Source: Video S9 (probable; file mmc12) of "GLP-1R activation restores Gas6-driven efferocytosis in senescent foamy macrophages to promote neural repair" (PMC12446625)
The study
The authors study how macrophages handle myelin debris after spinal cord injury in mice, and test what exendin-4 (Ex-4, a GLP-1 receptor agonist) and the Axl ligand Gas6 do to macrophage senescence and to the uptake of apoptotic cells (efferocytosis).

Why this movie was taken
It belongs to a live-imaging set of mouse bone marrow-derived macrophages co-cultured with apoptotic neurons (primary cortical neurons treated with staurosporine). By file order this is probably the group given myelin debris plus Ex-4; the caption does not say, and it could instead be a group that also had Gas6 knockdown, with or without added recombinant Gas6. Imaging is label-free optical diffraction tomography, shown in grey; there is no fluorescent marker, and nothing in the frames labels the neurons. The paper reads bright dots in the cytoplasm as lipid droplets. Single panel. The clock runs from 00:00:00 to 00:01:20, taken as 80 min because the text gives that duration; about 21 distinct frames. Scale bar 5 µm.

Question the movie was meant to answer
Do macrophages under this treatment take up apoptotic cells during the recording, and if so, when and how?

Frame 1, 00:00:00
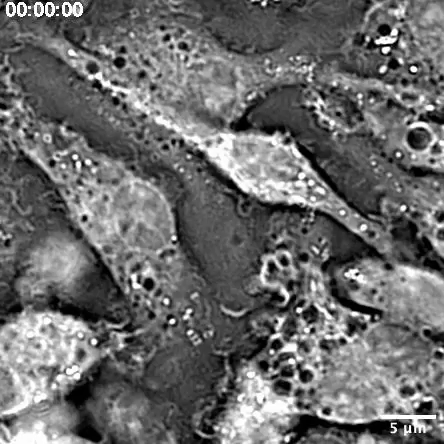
These are mouse bone marrow-derived macrophages, crowded together with neurons killed by staurosporine, and probably loaded with myelin debris and given Ex-4. In efferocytosis generally, dying cells expose phosphatidylserine, which Gas6 bridges to Axl on the macrophage. Actin then pushes membrane around the corpse, and the sealed phagosome fuses with lysosomes, leaving the macrophage with lipid and cholesterol to store or export. The movie asks whether macrophages already burdened with myelin lipid can still do this.

Contrast here comes from refractive index, so protein- and lipid-dense structures stand out from watery ones. The macrophages look spread and active: the one below centre is packed with low-index, fluid-like vacuoles, probably macropinosomes or endosomes, and its margin throws up curled folds that resemble ruffles or open cups. Several cells carry dense dots, read as lipid droplets, consistent with earlier lipid uptake. A dense-rimmed vacuole about 2.5 µm wide in a cell at the upper right could be a phagosome, but its contents look watery.

The compact, dense spindle cell in the centre, tapering at both ends, could be a contracted macrophage or a shrunken neuron; without a label, density cannot decide. A hazy, rounded body about 5 µm wide lies just off the flank of the left-hand macrophage, partly out of focus, and is the nearest candidate target: a corpse, or a raised part of another cell. No engulfment can be established yet; a cup closing around a whole body, dense or pale, would be the evidence.

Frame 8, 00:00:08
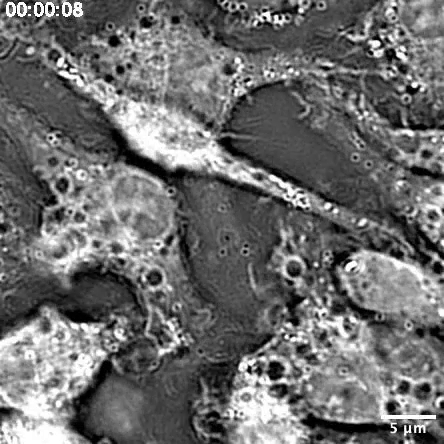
The spindle cell in the centre is crawling, so it is probably a live macrophage rather than a shrunken neuron. Over 8 min its body shifts about 9 µm along its long axis, roughly 1 µm/min, while a narrow, granule-filled tail stays stretched behind. Such a tail usually means that actomyosin pulls the body forward faster than the rear adhesions let go. Fine threads now span the cleared ground beside it, probably retraction fibres.

The left-hand macrophage makes contact with the hazy body on its flank. At 4 min that body has broken into wispy, curled folds pressed against the macrophage, and at 8 min a lobe continuous with the macrophage, full of small vacuoles and with a concave lower edge, occupies the same place. The macrophage could be reaching over a corpse, or the body could have been a raised, ruffling part of this or another cell that came into focus; no closed cup is visible.

The vacuolated macrophage below centre seems to be drinking: curled folds at its margin give way to round, dense-rimmed vacuoles with watery contents, as in macropinocytosis. Many dots now appear as rings, suggesting a focus change, so droplet numbers cannot be compared. The large upper-right vacuole keeps its size and moves toward the field's edge by 4 min, so it may simply have left view by 8 min.

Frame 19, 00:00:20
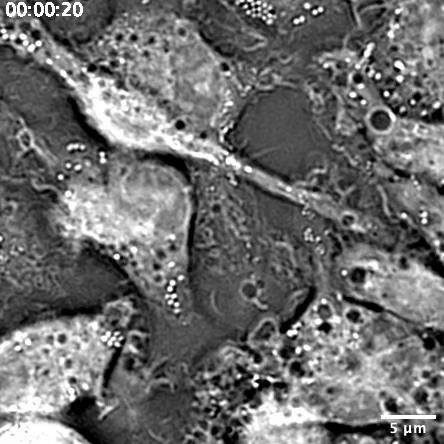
The left-hand macrophage gathers the material from its flank into itself, or comes to overlap it. Between 8 and 12 min the place where the hazy body and then the lobe lay is cleared, and a dense, granular patch about 4–5 µm across appears against the macrophage beside its nucleus and stays to 20 min. Uptake of a corpse would look like this, but so would retraction of a thick, ruffled lobe or stacking on a neighbouring cell; no rim separates the patch from the cytoplasm, so efferocytosis is possible but unproven. The same cell pulls in its lower process into a compact wedge, with droplets gathered in the tip.

The spindle cell keeps crawling more slowly: its body advances only about 3–4 µm in 12 min, roughly 0.3 µm/min, while its thinning tail shortens behind it, as expected when the rear adhesions finally give way.

At the upper right, a dense-rimmed vacuole about 2.5 µm wide persists from 16 to 20 min, so it is a real compartment, probably a macropinosome given its watery contents. A hazy round body beside the lower-left cell gives way to curled folds; capture or a focus shift could explain this. The ring-like dots are now solid, supporting the earlier focus explanation rather than new lipid storage.

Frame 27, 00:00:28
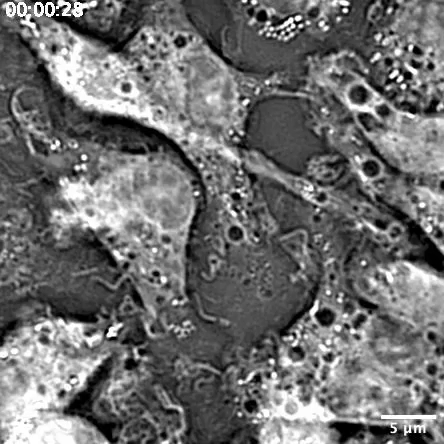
The spindle cell stops looking like a cord and begins to flatten: its leading part moves about another 4–5 µm away from its tail in 8 min and broadens, as expected if a contracted macrophage spreads. Its border with the vacuolated neighbour above becomes hard to trace. Close apposition or overlap is the likely reason; cell fusion or engulfment would need a shared or enclosing membrane, which is not visible.

Fluid uptake continues. The cell at the upper right extends its front, and its single prominent vacuole is followed by a pair, then several. The macrophage below centre now has fewer, larger vacuoles where small ones were packed, suggesting macropinosome fusion, although no fusion was caught.

A granular, rounded body about 3–4 µm wide appears beside the spindle cell's tail and persists for at least 4 min. It could be an apoptotic fragment or a folded ruffle. No cup closes around it. The left-hand macrophage's dense patch persists with a ragged outer edge, more like ruffled or stacked membrane than a rimmed phagosome, so efferocytosis remains unproven.

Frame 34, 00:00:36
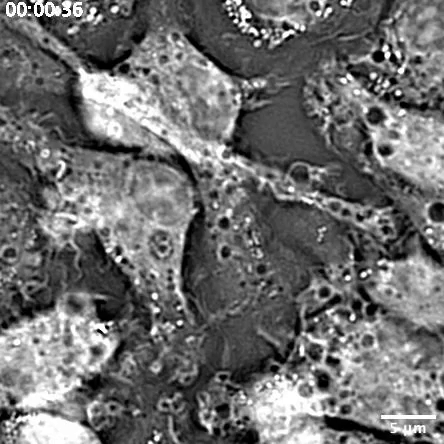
The spindle cell abruptly undoes its spreading and starts to pull back toward its own tail. It stays broad for about 4 min, then its leading part collapses to a thin strand within the next 4 min. The dense shoulder now sits about 4 µm back, and a smooth bulge roughly 9 by 4 µm fills the gap toward the macrophage below. Probably the front lost adhesion and actomyosin squeezed the cytoplasm rearward and sideways. However, a fine boundary crosses the bulge, so a second, overlapping cell is possible; I see no cup enclosing the bulge.

The granular body beside the tail breaks into folds and dots, and a watery, rimmed vacuole then lies nearby. This favours a ruffle forming a macropinosome over the apoptotic fragment I suggested. Beneath the tail, small vacuoles and dots collect in a flat sheet that was nearly empty, probably the neighbour's lamella filling with organelles.

The left-hand macrophage spreads a flatter sheet outward while its dense patch frays into folds. Below its nucleus, a rimmed compartment about 2 µm wide with granular contents persists for at least 4 min. It could be a phagosome holding a small fragment or a vesicle-filled endosome, but its entry was not seen, so efferocytosis remains unproven.

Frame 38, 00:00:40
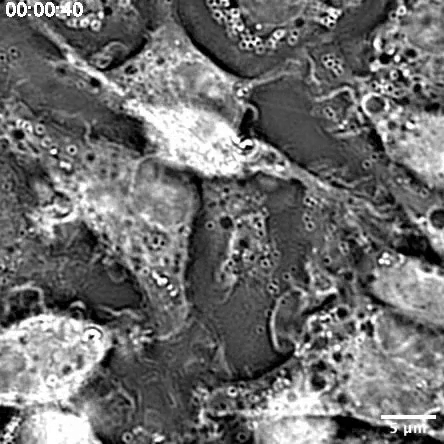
The spindle cell reverses. Its body runs back along its former tail, moving about 6–7 µm in 4 min, roughly 1.6 µm/min, and its former front now trails as a thin strand. The collapse seen before was therefore the start of a switch of polarity rather than a failed spread: actomyosin probably now pulls the body along the old tail, which is still attached. The separate bulge is no longer distinct, favouring its having been part of this cell, although overlap with a second cell remains possible. The dense body presses against the neighbour above, but no membrane encloses it.

At the lower right, the vacuolated macrophage raises a curved fold about 6 µm long around a watery space. This resembles a large ruffle or macropinocytic cup, not capture of a corpse, since no body lies within it.

The left-hand macrophage's granular compartment persists, now resembling a cluster of small vesicles. That slightly favours an endosome over a corpse-filled phagosome, but droplets elsewhere again look ringed, so focus may contribute. The dense patch on its flank is fading and breaking into folds. Efferocytosis remains unproven.

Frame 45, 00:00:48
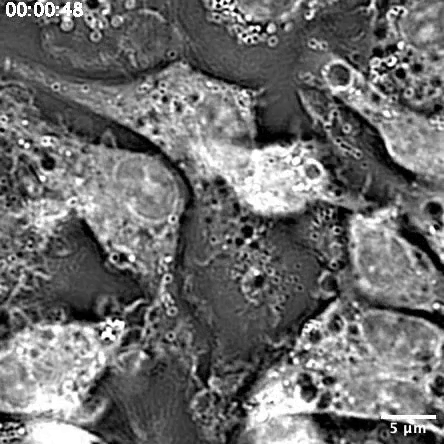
The spindle cell hauls itself past its neighbour along its former tail. Its dense body moves about 8–9 µm in 8 min, roughly 1 µm/min, and ends as a compact, droplet-bearing mass about 8 µm wide, while the strand that was once its front is drawn in. Midway, part of it overlaps the neighbour's nucleus, then most of it emerges beyond that cell's edge. This favours one cell sliding over or under another rather than engulfment or fusion, and actomyosin contraction probably pulls in the rear as the front holds.

At the lower right, the large curved fold is gone within 4 min, and a dense-rimmed, watery vacuole about 2 µm wide stands 3–4 µm away, less sharply outlined 4 min later. Macropinosomes form when ruffles close (PMC4689489), so a closed cup could explain this, but a smaller vacuole already lay near that spot before the fold rose, and closure falls between frames.

A straight border now cuts across the flank of the left-hand macrophage at 44 min, with the remaining dense material on its far side. This favours a neighbouring cell or lobe that had overlapped it over a corpse taken inside. The macrophage narrows its lower process around a string of droplets. Its granular compartment is no longer distinct, through remodelling or focus, so it cannot count as corpse uptake. Efferocytosis remains unproven.

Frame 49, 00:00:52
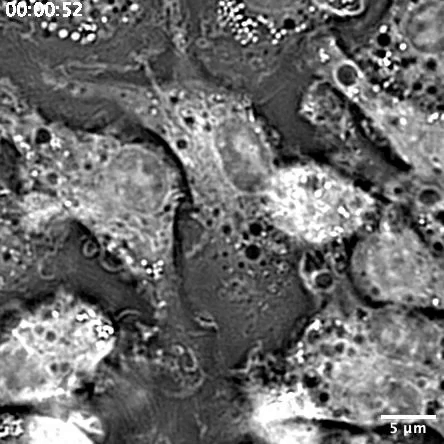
The spindle cell completes its pass and rounds up. Its body moves another 4 µm or so in 4 min, about 1 µm/min, and becomes a droplet-filled oval roughly 9 by 6 µm, with no obvious tail left. Releasing its rear attachments would let cortical tension round it up. The neighbour it crossed now shows an intact, clearly outlined nucleus, which strengthens the case for sliding rather than engulfment or fusion. The rimmed vacuole in the travelling cell is no longer distinct, but droplets have again changed from rings to solid dots, so focus may explain that.

Below the traveller, the watery vacuole that followed the curved fold is still there at about 2 µm wide, so it was not steadily losing fluid. Beyond the traveller, a thin cell's tapered tip gives way to a granular, folded knob about 4 µm wide. Local retraction with ruffling is likely; an apoptotic fragment is possible, but no cup surrounds it. The upper-right macrophage keeps its rimmed, watery vacuole, consistent with retained fluid cargo. The dense lower-left cell's upper margin lies only 1–2 µm further out, too little to call spreading. No corpse is visibly enclosed, so efferocytosis remains unproven.

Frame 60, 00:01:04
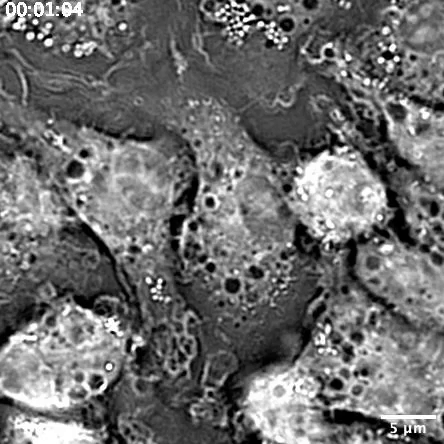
The dense traveller has nearly stopped and settled into a rounder cell about 8 µm across, shifting only 2–3 µm in 12 min. In its last 8 min, a smoother, nucleus-like zone appears among the droplets; this favours an intact macrophage over a corpse, though the zone is unlabelled.

Its neighbour now moves the opposite way. Its nucleus advances about 4 µm and its large vacuoles about 2 µm into its own flat lamella, the nucleus mostly in the first 8 min, while its upper tail narrows and retracts, consistent with actomyosin pulling the body after an anchored front. The upper-right cell likewise draws in its process, apparently carrying its watery vacuole several micrometres with it. The granular knob beside it thins into folds, which favours ruffling over an apoptotic fragment.

By 60 min a clear gap separates the left-hand macrophage from a denser cell beyond its flank, where the dense patch had lain. Two cells that had overlapped and then parted explain the patch better than a swallowed corpse. The left-hand macrophage also re-extends its lower process, ending in foamy, looped folds, probably ruffles and new macropinosomes. Nearby, a rimmed body about 3 µm wide appears only now; it could be a cup or a fragment. Efferocytosis remains unproven.

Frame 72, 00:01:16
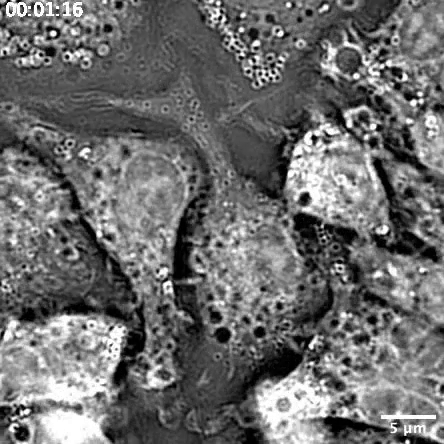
The macrophages keep hauling their bodies along anchored fronts. The traveller's neighbour moves its nucleus and vacuoles another 4–5 µm into its lamella over 12 min, about 0.4 µm/min, and its broad upper region thins to a droplet-dotted strand. This supports rear contraction behind a held front.

The dense traveller spends 8 min rounded, then becomes angular in the last 4 min. Its lower margin straightens and a gap opens beside a droplet-bearing strand, perhaps its own retracting edge. Its nucleus-like zone persists, further favouring a live macrophage. Above, a foamy cell's droplet cluster advances about 4 µm, but droplets again look ringed, so focus prevents judging lipid gain.

The most cup-like structure of this interval forms beside the dense mass at the lower right. At 68 min a ring about 4 µm wide with honeycombed contents stands against that mass; at 72 min rimmed, watery vacuoles up to about 2 µm wide take its place, and at 76 min only pale folds remain. This sequence fits a foamy ruffle forming short-lived macropinosomes better than a retained corpse. The rimmed body near the left-hand macrophage is gone by 68 min, lost among folds or carried into this ring. At the upper right, a thick-rimmed compartment about 2.5–3 µm wide with radiating threads appears in the last frame; it could be a macropinosome or cup, and holds no visible body. Efferocytosis remains unproven.

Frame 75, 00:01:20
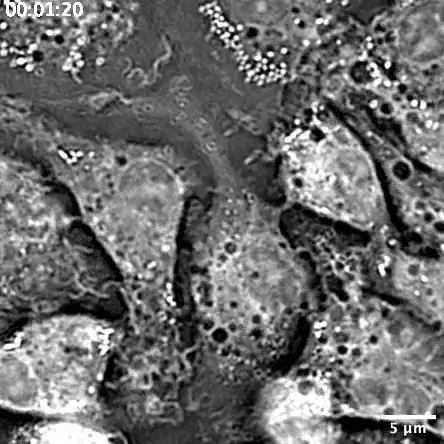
The macrophages end the recording still crawling and ruffling, with no demonstrable corpse uptake. The traveller's neighbour moves its nucleus about 1–2 µm toward vacuoles that barely advance, as if its front stalls while the rear contracts. The traveller becomes teardrop-shaped, with droplets bunched opposite its tapered end, suggesting renewed polarity.

The thick-rimmed compartment at the upper right gives way to a watery vacuole about 2 µm wide nearby. If it is the same compartment, a closed macropinosome is more likely than a corpse-filled phagosome. Beside the traveller, the droplet-bearing strand becomes a foamy network of watery spaces, arguing against a simple retracting edge. The left-hand macrophage's shrunken tip opens again into lacy folds.

The dense mass at the lower right could be a live cell or an apoptotic body; its earlier foamy folds and vacuoles favour a live cell. Droplets are solid again, as expected from a focus shift. Over 80 min, these cells show active motility and probable fluid uptake; efferocytosis is neither proven nor excluded without labelled neurons.

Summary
These macrophages combined stop-and-go crawling with active membrane ruffling and probable fluid uptake. In crawling cells generally, actin extends an attached process and actomyosin contraction pulls the body after it. The dense spindle-shaped macrophage first moved away from its granule-filled tail (0–28 min). Its front collapsed between 32 and 36 min, and it ran back along its former tail at up to about 1.6 µm/min, sliding past its neighbour by 52 min. It then rounded up and was teardrop-shaped by 80 min. The neighbour's organelles collected in a flat lamella, and its nucleus followed about 9 µm into it between 52 and 76 min as its upper region thinned.

Cell margins formed folds, and watery, rimmed vacuoles persisted or appeared nearby, as expected for macropinocytosis. The clearest sequences were a large fold followed by a nearby vacuole (40–44 min) and a honeycombed ring replaced by watery vacuoles (68–72 min). Dense dots, read as lipid droplets, stayed abundant in some cells, but focus shifts prevent judging lipid gain. No corpse was seen entering a cell.

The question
The movie answers this only partly: I could follow no complete efferocytic event, so it gives no time or mechanism for one. The best candidate came early. A hazy body beside the left-hand macrophage broke into folds at 4 min and merged with its flank at 8 min; from 12 to 36 min a dense patch lay there instead. That resembles uptake, but no cup or rim closed around it. At 44 min a border left the remaining dense material outside the macrophage, and by 60 min a separate cell lay beyond a gap, so overlapping cells are likelier.

Other candidates were weaker. The granular body at 28 min broke into folds by 36 min. The granular compartment at 32–40 min had no visible entry and was later lost. The honeycombed ring at 68 min became watery vacuoles. The thick-rimmed compartment at 76 min held no visible body. The traveller's overlap with its neighbour at 40–48 min ended with both cells intact.

Lack of density alone does not rule a target out: in another movie of this set (mmc13), a macrophage appears to close over a pale, rimmed body about 8 µm wide between 12 and 28 min, though that body is unlabelled too. I found no comparable closure here. Uptake outside this field or focal plane, of small fragments, or before recording remains possible. Without labelled neurons or a confirmed treatment group, the movie cannot show what Ex-4 or Gas6 did.

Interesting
1. The spindle-shaped macrophage reversed direction, apparently re-using its former tail as a leading process (32–52 min). This could be confined searching or contact-triggered repolarisation. The reversal is clear; its cause is a guess. Actin and myosin reporters, tracked in sparse and crowded cultures, would test it.

2. Macrophages seem to devote much membrane activity to drinking. Similar folds and watery vacuoles appear in other movies of the set, so they need not reflect this treatment. Drinking might compete with corpse uptake for membrane, or be mistaken for it. Macropinocytosis is likely but unproven. Large fluorescent dextran, the inhibitor EIPA and pH-sensitive labelled corpses would separate the two routes.

3. Droplet load differs greatly between neighbours: the foamy cell at the top keeps a tight cluster (28–80 min), while the traveller's neighbour shows few. This could mean unequal myelin uptake, or unequal lipid storage and export. The difference is clear in this plane; its cause and the droplets' identity are uncertain. Volumetric imaging with BODIPY and labelled myelin, plus a senescence marker, would test it.

